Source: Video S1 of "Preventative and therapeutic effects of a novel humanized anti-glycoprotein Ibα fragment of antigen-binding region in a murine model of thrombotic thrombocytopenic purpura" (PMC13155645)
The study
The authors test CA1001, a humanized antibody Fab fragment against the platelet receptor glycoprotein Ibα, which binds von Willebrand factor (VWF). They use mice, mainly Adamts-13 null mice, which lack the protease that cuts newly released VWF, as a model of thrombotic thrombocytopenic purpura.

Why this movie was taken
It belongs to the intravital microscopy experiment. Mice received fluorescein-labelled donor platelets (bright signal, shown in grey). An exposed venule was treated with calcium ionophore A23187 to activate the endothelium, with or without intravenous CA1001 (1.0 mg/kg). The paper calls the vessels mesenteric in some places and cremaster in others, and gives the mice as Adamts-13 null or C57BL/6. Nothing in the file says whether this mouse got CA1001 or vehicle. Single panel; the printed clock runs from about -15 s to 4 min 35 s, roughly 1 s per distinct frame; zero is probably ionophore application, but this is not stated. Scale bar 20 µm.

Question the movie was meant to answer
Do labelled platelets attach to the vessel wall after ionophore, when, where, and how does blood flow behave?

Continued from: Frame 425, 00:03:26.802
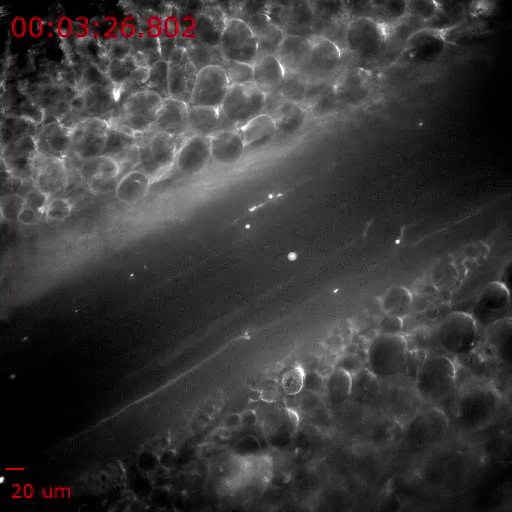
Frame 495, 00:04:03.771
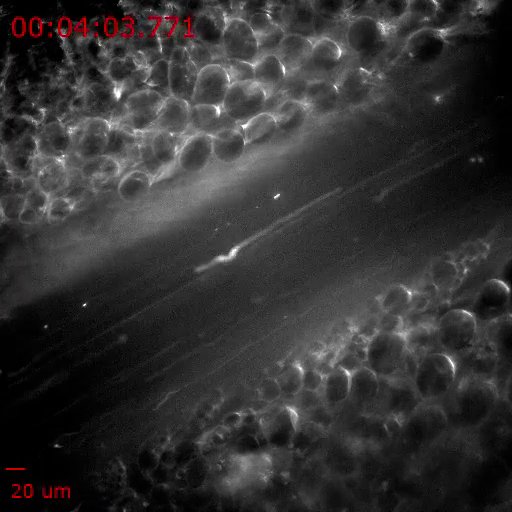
The venule wall now gives several platelets holds of 20 s or more but still builds no thrombus. The small body near the lower wall stays almost in place until about 220 s, some 24 s in all. One near the upper wall, there since about 185 s, remains until at least 218 s and probably 226 s, creeping some 20 µm. This supports temporary stabilisation by integrins or dense VWF. Two others on that side move slowly downstream, one about 14 µm between 212 and 227 s and one at about 1 µm/s from 223 s on, fitting slow GPIbα–VWF translocation.

The beaded row is gone by 213 s. A bright platelet pair now sits within several µm of its former site, perhaps recaptured on surviving VWF, though the site looked empty between.

The thick, kinked thread, about 175 µm long, is new and probably traces a labelled cell or clump that slowed mid-exposure rather than a fixed VWF string. Fainter streaks bend similarly, suggesting a shared pulse or vessel movement. No large wall-hugging mass appears in this interval, and continuing streaks show an open lumen.

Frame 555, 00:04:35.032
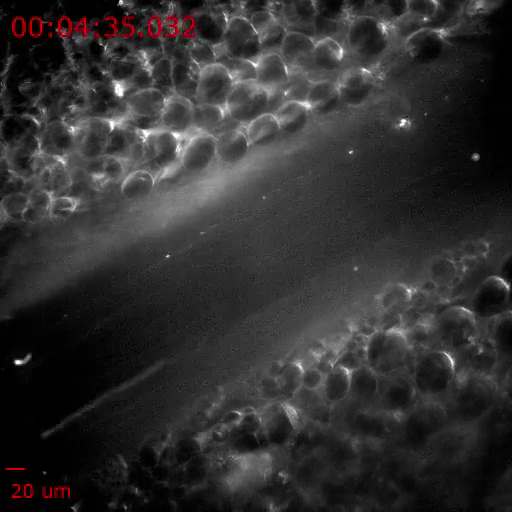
The venule wall keeps single platelets for tens of seconds, yet the recording ends without a thrombus. In the lower half of the vessel, one small body stays at the same site from about 250 s to the end, at least 25 s, moving less than 5 µm, which suggests integrin-stabilised attachment or dense VWF. Nearer the upper wall, one body has crept about 45 µm since 223 s, and a closely spaced pair, later seen mainly as one body, creeps about 55 µm in 27 s. Those steady 1 to 2 µm/s fit GPIbα–VWF bonds breaking and re-forming.

Larger bodies hold only briefly. Two bright round ones, probably platelet clumps or labelled leukocytes, stop for about 6 s from 250 s and about 3 s from 254 s. A ragged cluster near the upper wall holds from about 269 to 274 s, then is gone. Another ragged clump stands about 200 µm downstream from about 273 s, while the first site is still occupied, so it is probably a different clump or a detached piece.

The thick thread is gone by 248 s, supporting a moving cell's trace. Fewer streaks appear at the end, but one about 140 µm long shows continued flow. Without knowing treatment, this limited adhesion cannot be credited to CA1001.

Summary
Activated endothelium can release long VWF strings that catch platelets through GPIbα, and ADAMTS-13 normally cuts them. Neither VWF nor the receptors are labelled here, so the bonds are inferred.

Before clock zero, labelled cells mostly passed the venule wall, though one crept along it from about -4 s. From about 3–5 s, platelets or small clumps appeared along the upper wall and soon along both, but sharpening focus blurs the true onset. Most slid or left within 10 s, while a few held for 20–40 s, early (29–71 s) as well as late (185–226 s, 250 s to the end).

Large labelled bodies, probably platelet aggregates, repeatedly moved along the lower wall between about 31 and 184 s. They mostly crept at 3–25 µm/s, broken by sudden slips. Two that brightened strongly disappeared abruptly, near 135 s and 170 s, as if their tethers had failed; a third slipped about 140 µm in 0.8 s near 176 s.

Lengthwise streaks showed that blood still flowed. Capture was real but loss kept pace, so no lasting thrombus formed.

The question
This movie answers partly. Labelled platelets do attach after zero, some by about 4 s, but mostly for seconds. They stop along both walls and over the lumen, probably on the near or far wall (124–143 s), while large masses favour the lower wall (167 s). Flow continues: streaks near 129 and 170 s suggest speeds above about 400 µm/s, and two that cross most of the field (55 and 140 s) above about 700 µm/s, if each is one cell's path in one frame. The vessel never occludes.

The movie cannot fix the onset, because focus and brightness change around zero and ionophore timing is unstated. It cannot by itself show whether CA1001 acts, since treatment is unknown. The paper's other movie, also unmarked for treatment, makes a useful contrast: within about 10 s of its zero, bright clumps crowd both walls, covering roughly 12–24% of the vessel area in the first 50 s and about 10% later, against at most about 2% here, and usually well under 1%. That would fit CA1001 here and vehicle there, but this is a guess from one vessel each, and display settings may differ.

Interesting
Large masses arrive repeatedly along one wall up to about 184 s, and none follows. Upstream endothelium may shed aggregates for a limited time as VWF is released and depleted. The arrivals are clear; the source is a guess, and leukocytes carrying platelets are possible. Image upstream with VWF and leukocyte labels.

Masses stall, then slip. The first bright one lodges for over 10 s at 3–5 µm/s, lurches about 70–85 µm in 0.8 s, brakes and vanishes (116–135 s). The second nearly doubles in length before its rear jumps forward and it vanishes (167–170 s). Flow may stretch a VWF-linked clump until its tethers fail. I am fairly sure of the slips, less sure of the stretching, because glare and focus could mimic it. Fast confocal imaging with labelled VWF, with and without added ADAMTS-13, would test it.

Most contacts last seconds, but a minority hold for 20–40 s, moving 1 µm/s or less, both early and late; still bodies are fewest at about 155–185 s and commoner after 200 s. Platelets may switch to integrin bonds, or meet denser VWF, and late wall shear may fall. Confidence is moderate for the holds, low for the cause. Measure shear and compare an αIIbβ3 blocker with GPIbα blockade.

